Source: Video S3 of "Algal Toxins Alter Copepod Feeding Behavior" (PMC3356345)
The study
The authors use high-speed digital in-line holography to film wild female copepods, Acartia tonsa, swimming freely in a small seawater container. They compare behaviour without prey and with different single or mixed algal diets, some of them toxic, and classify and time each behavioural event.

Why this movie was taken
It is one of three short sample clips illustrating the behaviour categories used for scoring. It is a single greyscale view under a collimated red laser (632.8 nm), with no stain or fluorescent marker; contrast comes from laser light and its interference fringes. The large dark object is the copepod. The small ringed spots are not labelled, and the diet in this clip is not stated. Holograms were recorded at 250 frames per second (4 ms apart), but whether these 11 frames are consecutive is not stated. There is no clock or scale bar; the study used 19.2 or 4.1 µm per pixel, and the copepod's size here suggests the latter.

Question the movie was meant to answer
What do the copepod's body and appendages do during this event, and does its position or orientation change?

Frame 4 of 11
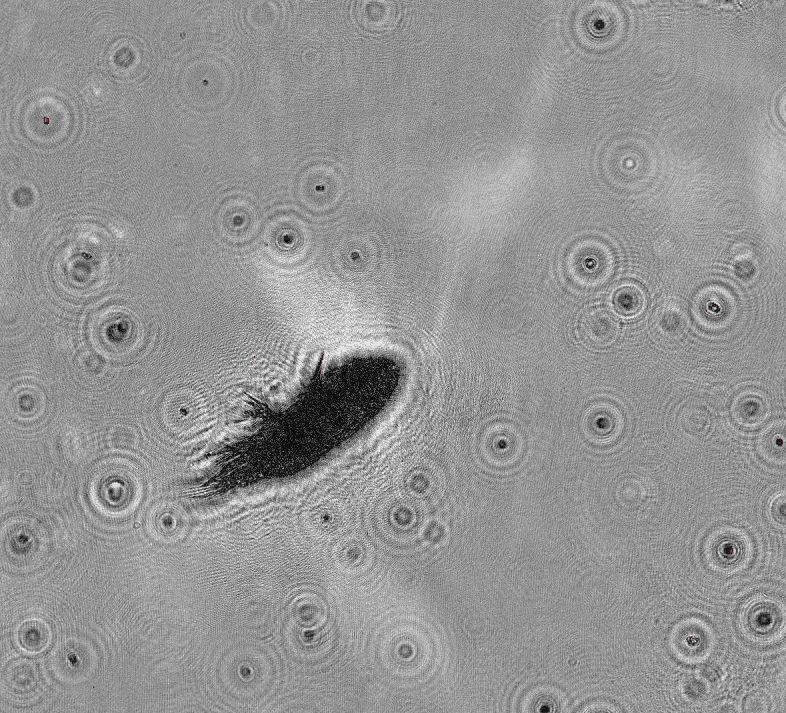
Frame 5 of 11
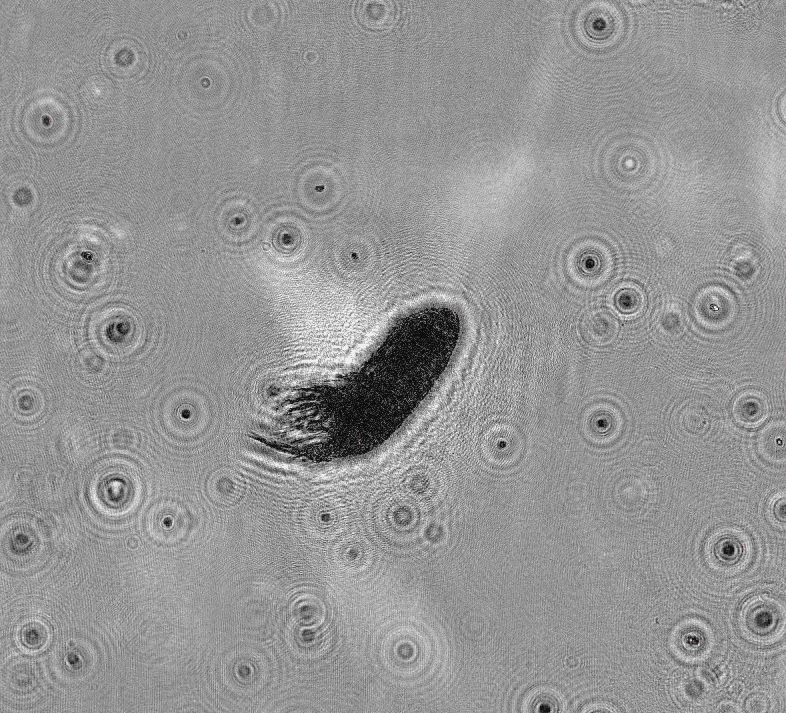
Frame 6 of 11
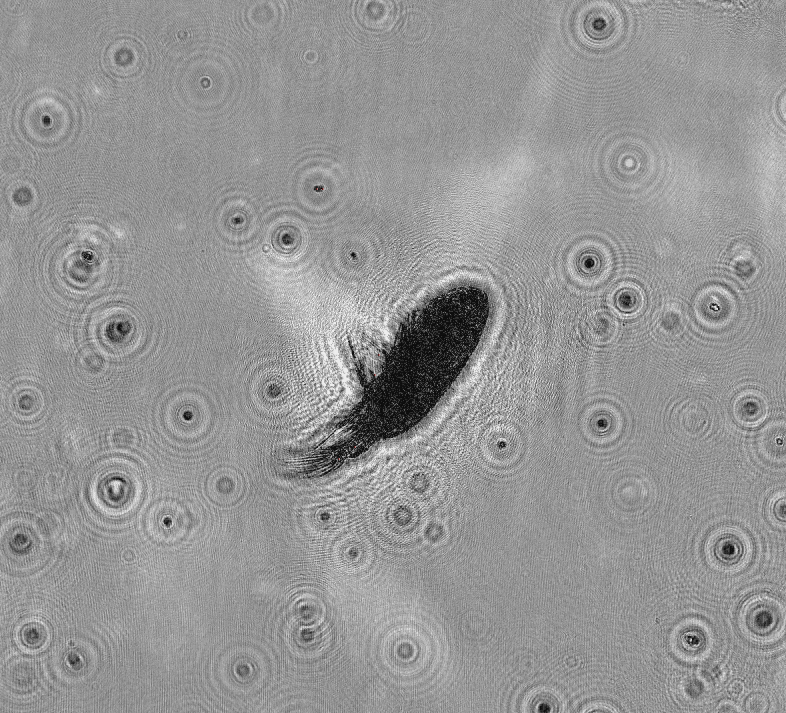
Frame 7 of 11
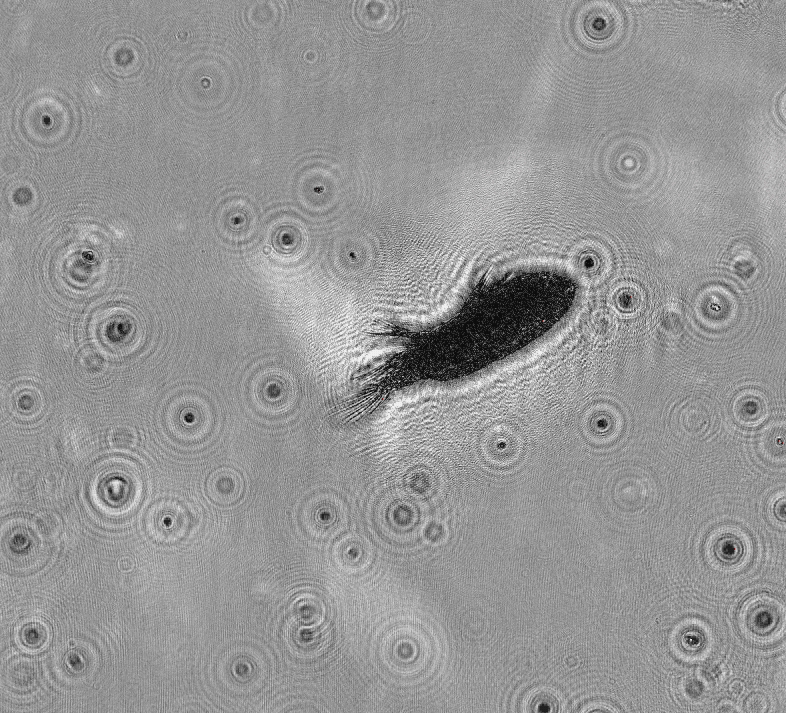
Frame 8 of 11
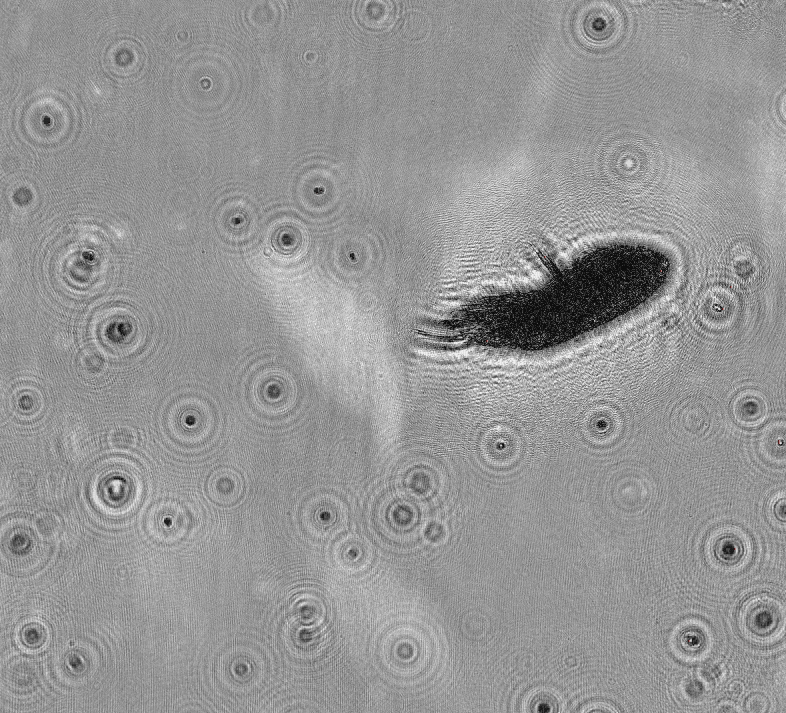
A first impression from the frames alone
Ventral tail curl repeats as the body swings back, and persists when she has almost stopped. Seen: the urosome flexes ventrally in frames 5 and 8-9, with the prosome rotating back head-ventrally in frames 5 and 9. The curl is still strong in frame 10, when she hardly advances. Inference: forward drag would align the tail with the path, so active flexor muscles probably act as a brake and counter-torque each cycle. Angular momentum exchange inside the body and drag on the caudal fan could both contribute.

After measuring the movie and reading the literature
Copepod tail curls under after each leg kick
In all three leg kicks filmed in two clips, this copepod's tail curled under the belly as the body swung back, and stayed curled after she had nearly stopped; such tail flipping is already described for copepod jumps, and whether it works as a brake was not tested here.

Braking, torque and muscle activity were not measured and cannot be from these clips. What is seen is the tail curl itself: in 3 of 3 leg kicks, in 2 of 2 jump clips, from at most two animals, the tail curls under the belly as the body swings back.

A copepod kicks with legs slung under its body, so each power stroke tips the head up and each recovery lets it swing back. In Video S3 the tail bends 38 degrees dorsally in frame 3, curls 60 degrees ventrally in frame 5, is straight in frame 7 and curls 61-64 degrees in frames 9-10. Bend follows the preceding body rotation (r = 0.93 in S3, 0.73 in the hop), but their signs agree in only 8 of 10 and 8 of 11 steps; frame 8 is an onset, before the body swings back. In frame 10 she moves 11 pixels, against 89 into frame 8, yet the curl remains. In the hop it is 68-84 degrees in frames 9-12 and 53 degrees at the end.

The first reader argued that drag would align the tail with the path, so muscle must bend it. That step fails for S3: the rear of a rotating body does not follow the path of its centre. Drag along the measured tail-base motion fits the tail direction (r = 0.975) apart from a steady 21-degree ventral offset, and predicts frame 10 within 2 degrees. Nor do tail and body counter-rotate regularly (3 of 9 steps).

Two other clips favour muscle. After the hop the passive prediction misses by 72-161 degrees, though backward drift and wake flow could contribute. And a frame-by-frame check that I had not run before found a tail flick during feeding in S4: without a jump, the tail swings about 28 degrees ventrally in two frames while the body turns about 10 degrees the other way. That is one event, from a dorsal posture to nearly straight, and feeding appendages were moving hard. It corrects my earlier statement that feeding clips lack flips. I put an actively driven flip, assisted by drag, at 75%.

The source paper does not describe the tail in the passages I read, and Figure 2b shows it unlabelled; Figure 4 and Table 1 do not bear on it. The nearest paper opened, on Oithona escape, already gives the dorsal and ventral flips, their phase and their role in limiting body rotation. Left over are angles for Acartia, the hold after the kick and one flick without a jump.

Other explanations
1. Passive drag vane (about 20%). The first reader assumed drag aligns the tail with the path, but the tail base also swings as the prosome rotates. Alignment opposite to the tail-base velocity fits S3 tail direction with r = 0.975, bias -21 deg, residual SD 9.8 deg (path alone r = 0.90, SD 25; prosome axis r = 0.56, SD 34). On frames 4-11 only, r is 0.89, 0.72 and -0.02. It is a consistency test, since it uses the observed base motion. Against: it fails in S2 (RMS error 93 deg overall, 72-161 deg in frames 10-15), and the S4 flick occurs almost without body travel. In its favour in S2: she drifts slowly backward and wake water moves, so flow could hold the tail under.
2. Purely internal angular momentum exchange (about 3%): opposite rotation in only 3 of 9 S3 steps; S4 shows it once.
3. Projection or hologram artefact (under 2% for the whole effect): recurs in a second clip, in urosome and setae; angle sizes may be affected.
4. Slow posture unrelated to the kick: static bends exist (about 32-46 deg dorsal in S4, 22-25 deg ventral in S5), but they do not explain two peaks in S3.

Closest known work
Nearest, opened: PMC10784515, escape of the cyclopoid Oithona davisae, 2024. It states that the kick ends with a dorsal flip of the urosome, that recovery includes dorso-ventral flipping, that the urosome mainly prevents strong body rotation during the stroke (citing Kiørboe et al. 2010, not found in my searches and not opened), and that in recovery the abdomen strikes ventrally against oncoming water, leading to ventral rotation of the body axis. Same: phase, sign, link to body pitch, proposed function. Differs: cyclopoid, 1,200 fps; no bend angles or post-stop hold in the passages read. What is left as new: only bend angles for Acartia tonsa, the hold after the kick (2 of 2 jump endings) and one flick without a jump.
Also opened: PMC10336373, Centropages flexes its urosome dorsally while sinking; PMC11567967, tail movement in turns of Euchaeta antarctica; PMC13725759 and PMC3384626, nothing on urosome flexion in the searches. Seen in search only: PMC3480368, nauplii.

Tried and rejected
Path-only drag alignment: right trend, worse fit than tail-base velocity. Constant tail posture: rejected in S3. Simple counter-rotation in jumps: opposite in only 3 of 9 steps. Passive vane as a full explanation: fits S3 apart from an offset, fails in S2 after the stop. My first claim that feeding clips show no tail flip: wrong for S4, found by the frame-by-frame check. Flow near the tail in the jump clips: not measured; few particles at unknown depth, and the debris by the S2 tail tip stays with the animal.

